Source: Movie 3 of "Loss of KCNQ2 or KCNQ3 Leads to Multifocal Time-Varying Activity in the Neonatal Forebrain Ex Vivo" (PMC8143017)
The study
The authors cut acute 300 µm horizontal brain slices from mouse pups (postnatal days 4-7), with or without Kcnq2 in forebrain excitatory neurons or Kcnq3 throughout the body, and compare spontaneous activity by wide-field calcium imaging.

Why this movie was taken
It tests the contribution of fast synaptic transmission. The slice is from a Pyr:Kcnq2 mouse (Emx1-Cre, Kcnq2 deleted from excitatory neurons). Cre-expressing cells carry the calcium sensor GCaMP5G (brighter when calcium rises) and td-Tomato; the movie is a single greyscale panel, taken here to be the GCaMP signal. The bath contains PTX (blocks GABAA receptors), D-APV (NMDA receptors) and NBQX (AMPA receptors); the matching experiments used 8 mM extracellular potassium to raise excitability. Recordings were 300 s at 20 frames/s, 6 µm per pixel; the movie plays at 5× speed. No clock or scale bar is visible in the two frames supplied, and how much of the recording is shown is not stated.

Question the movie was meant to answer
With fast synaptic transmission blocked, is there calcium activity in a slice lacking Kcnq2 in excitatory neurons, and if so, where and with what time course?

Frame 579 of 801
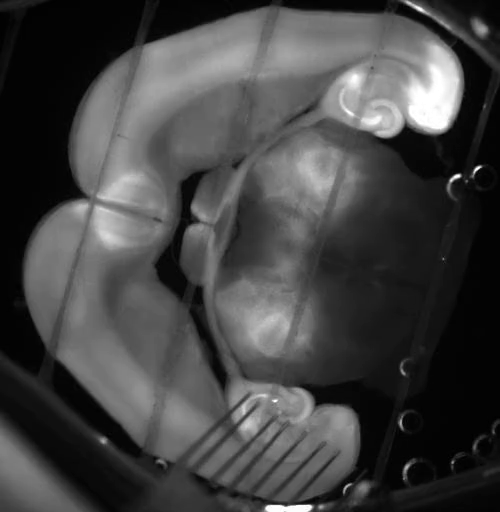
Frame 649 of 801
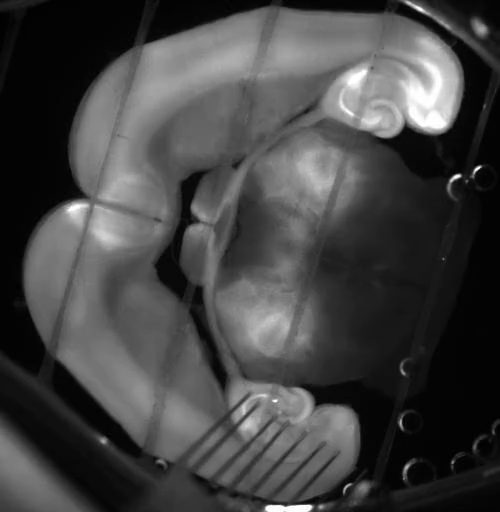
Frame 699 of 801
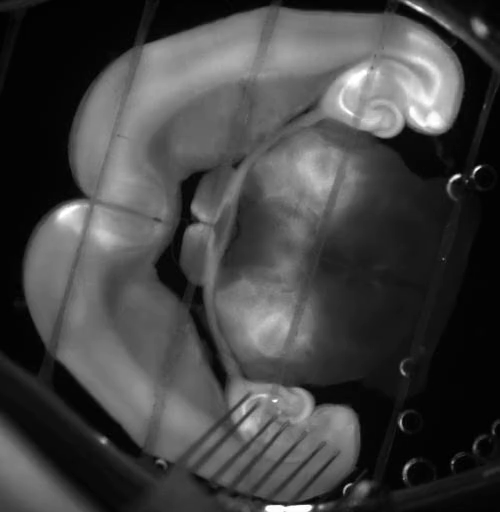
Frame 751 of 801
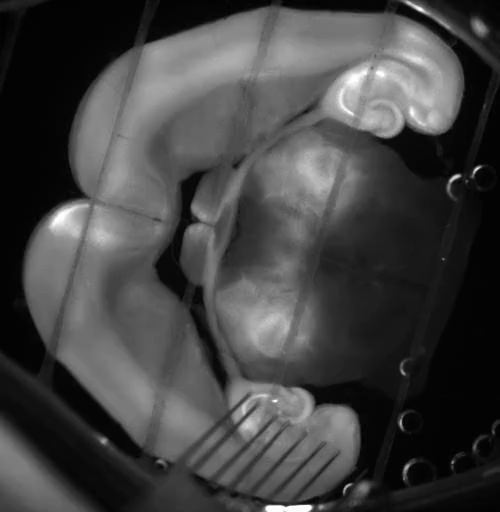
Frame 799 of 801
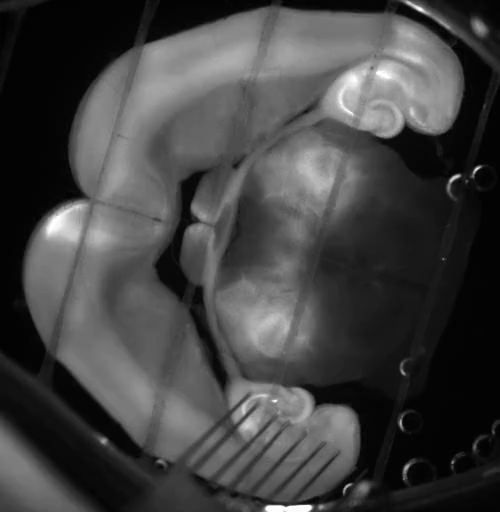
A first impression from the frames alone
Fast rhythmic pulses appear to sweep backward from the slow leading edge into tissue recruited earlier. Seen, as measured in the earlier notes: the superficial zone swells and dims about every 25-26 frames, and pulses begin near the advancing edge and sweep back toward the fissure; the contact sheets alone sample too coarsely to show this. The slow zone meanwhile creeps the other way round the pole. Inference: two processes with different speeds and opposite directions coexist without fast synapses. The newest tissue, at an intermediate depolarization, may be the pacemaker, while older tissue follows through gap junctions, field effects or potassium. A moving source that launches faster waves is known from 4-AP hippocampal slices, but this is neonatal cortex under a broader receptor block.

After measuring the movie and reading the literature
Pulses start inside a creeping zone, spread back
In one newborn mouse brain slice lacking Kcnq2 in excitatory neurons, with the main fast synaptic receptors blocked, the last four of ten measurable calcium pulses swept backward from near the edge of a slowly creeping active zone into tissue recruited earlier, about 12-19 times faster than the zone moved; whether their starting point truly travels with the edge is not settled.

Cortex from Kcnq2-lacking pups goes on producing large calcium events with GABAA, AMPA and NMDA receptors blocked; the paper shows this, shows that TTX stops it, and suggests potassium diffusion. Does the slow zone creeping round the frontal pole in Movie 3 hide a faster process running the other way?

Late in the movie, yes. The front advances at 0.159 px/frame and tissue behind it pulses about every 25 frames; inactive regions are flat, so this is not flicker. In a fixed stretch of pole, 4 of 10 measurable pulses, all from about frame 690, reach front-side tissue first, with delays of 0.46-0.64 frame per pixel. None of 2000 directionless surrogates gave even three such sweeps. Three earlier pulses are backward by no more than the sampling limit, and three run forward. The reader's range of 579-799 is too wide.

Pulses begin about 13 px behind the edge in 9 of 9, and in 7 of 9 spread both back and forward. Does that origin travel with the front? This is unsettled. On the main line a steady drift fits best; at two of three other depths a fixed origin fits better, and neither the early nor the late pulses alone show a trend. Movie 2, apparently the same slice without blockers, shifts the origin the front's way in 10 of 10 pulses, but clipping near the origin may bias this. In Movie 4, 12 of 16 pulses look two-sided with lags too short to trust. No opened movie replicates the blocker condition.

The direction into the fissure also varies; the medial bank sometimes leads. Neighbouring oscillators with graded phase, rather than a transmitted signal, remain possible.

The likeliest account is that recently recruited cells burst while a slower process recruits new tissue. Cause is untested: gap junctions, electric fields, potassium and unblocked receptors cannot be told apart here.

The paper plots the slow migration and the ripples but averages whole regions; in what I read and viewed it does not describe pulse direction or origin. The layout is known from human seizures with working synapses and from 4-AP hippocampus, where APV removed the fast spikes. What remains new is late backward pulsing under combined block in neonatal cortex: a new case of a known kind, one slice. The deciding experiment is two-site field recording under blockers with a larger set of slices, then a gap-junction blocker.

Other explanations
1. Flicker, motion or codec artefact: control regions flat, lags 8-10 frames over 16 px. 0.02.
2. Phase gradient between weakly coupled local oscillators, no transmitted signal: for, early pulses near-synchronous or forward, bank and pole change relative phase; against, four late sweeps with r -0.96 or stronger and 0 of 2000 surrogates (which exclude chance, not a phase gradient). Not excluded. 0.35, overlapping with the best explanation.
3. One or two fixed sources, with a shift near frame 690: for, constant preferred on two of three extra lines; against, main line prefers linear to step by 4.3 AICc. Not excluded. 0.4.
4. Residual transmission through incomplete block or unblocked receptors (mGluR, GABAB, neuromodulators): control slices silent in the same drugs (Fig 8) and Kcnq3-null neocortex mostly silent (Fig 12), so the block works in general; not tested in this slice. 0.15.
5. Glial slow wave: Emx1-Cre can label some glia (established knowledge); TTX block and the rhythm favour neurons. 0.1 for the slow part.
6. Gap junctions, electric field or potassium for the fast limb: cannot be separated here.

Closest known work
Nearest: PMC4820627 (Smith 2016, opened): in human seizures a slow ictal wavefront launches fast waves, forward before recruitment and opposite to the front afterwards; it cites the same in mouse slices. Same: slow edge with faster backward waves. Differs: intact synapses, adult human electrodes, 0.2-0.3 m/s waves described as synaptic. PMC5784157 (Chiang 2018, opened): 4-AP hippocampus, a slow wave as moving source of fast spikes; APV abolished the fast spikes in 4 of 4 slices, the slow wave remained. Here fast pulses persist with NMDA, AMPA and GABAA blocked, in neonatal cortex, at far lower speeds. PMC7096537 (Papasavvas 2020, opened): gap-junction spread among interneurons in high potassium at 59 mm/s; a mechanism lead, no slow front. Not opened (abstracts): PMC5852068 and PMC8797236, ictal source and wavefront models. What is left as new: late backward pulses behind a slow front under combined AMPA, NMDA and GABAA block in neonatal Kcnq2-null cortex, in one slice.

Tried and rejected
Flicker or perfusion rhythm: rejected. Backward sweep throughout 579-799: rejected. Origin at the very edge: rejected in Movie 3, 9 of 9 behind it. Steady travel of the origin: not established; models disagree between lines. Movie 2 as clean proof of a moving source: rejected because of clipping. Splitting pulses at their earliest point biases limb signs, so fixed-window fits are the main test. Cross-correlation lags beyond 11 px jumped a cycle and were discarded. Plane-wave fit: R2 0.58 and 0.69 near 698 and 749, 0.11 and 0.03 near 726 and 775. Continuation along the arc into the fissure: not supported. Medial bank before frame 600: no clean direction; bank 560-720 did show a lag gradient, higher toward the deep end, which is backward relative to the earlier front, but the bank was not scored pulse by pulse beyond a check. Temporal cortex of Movie 3: weak rhythm, not fitted.

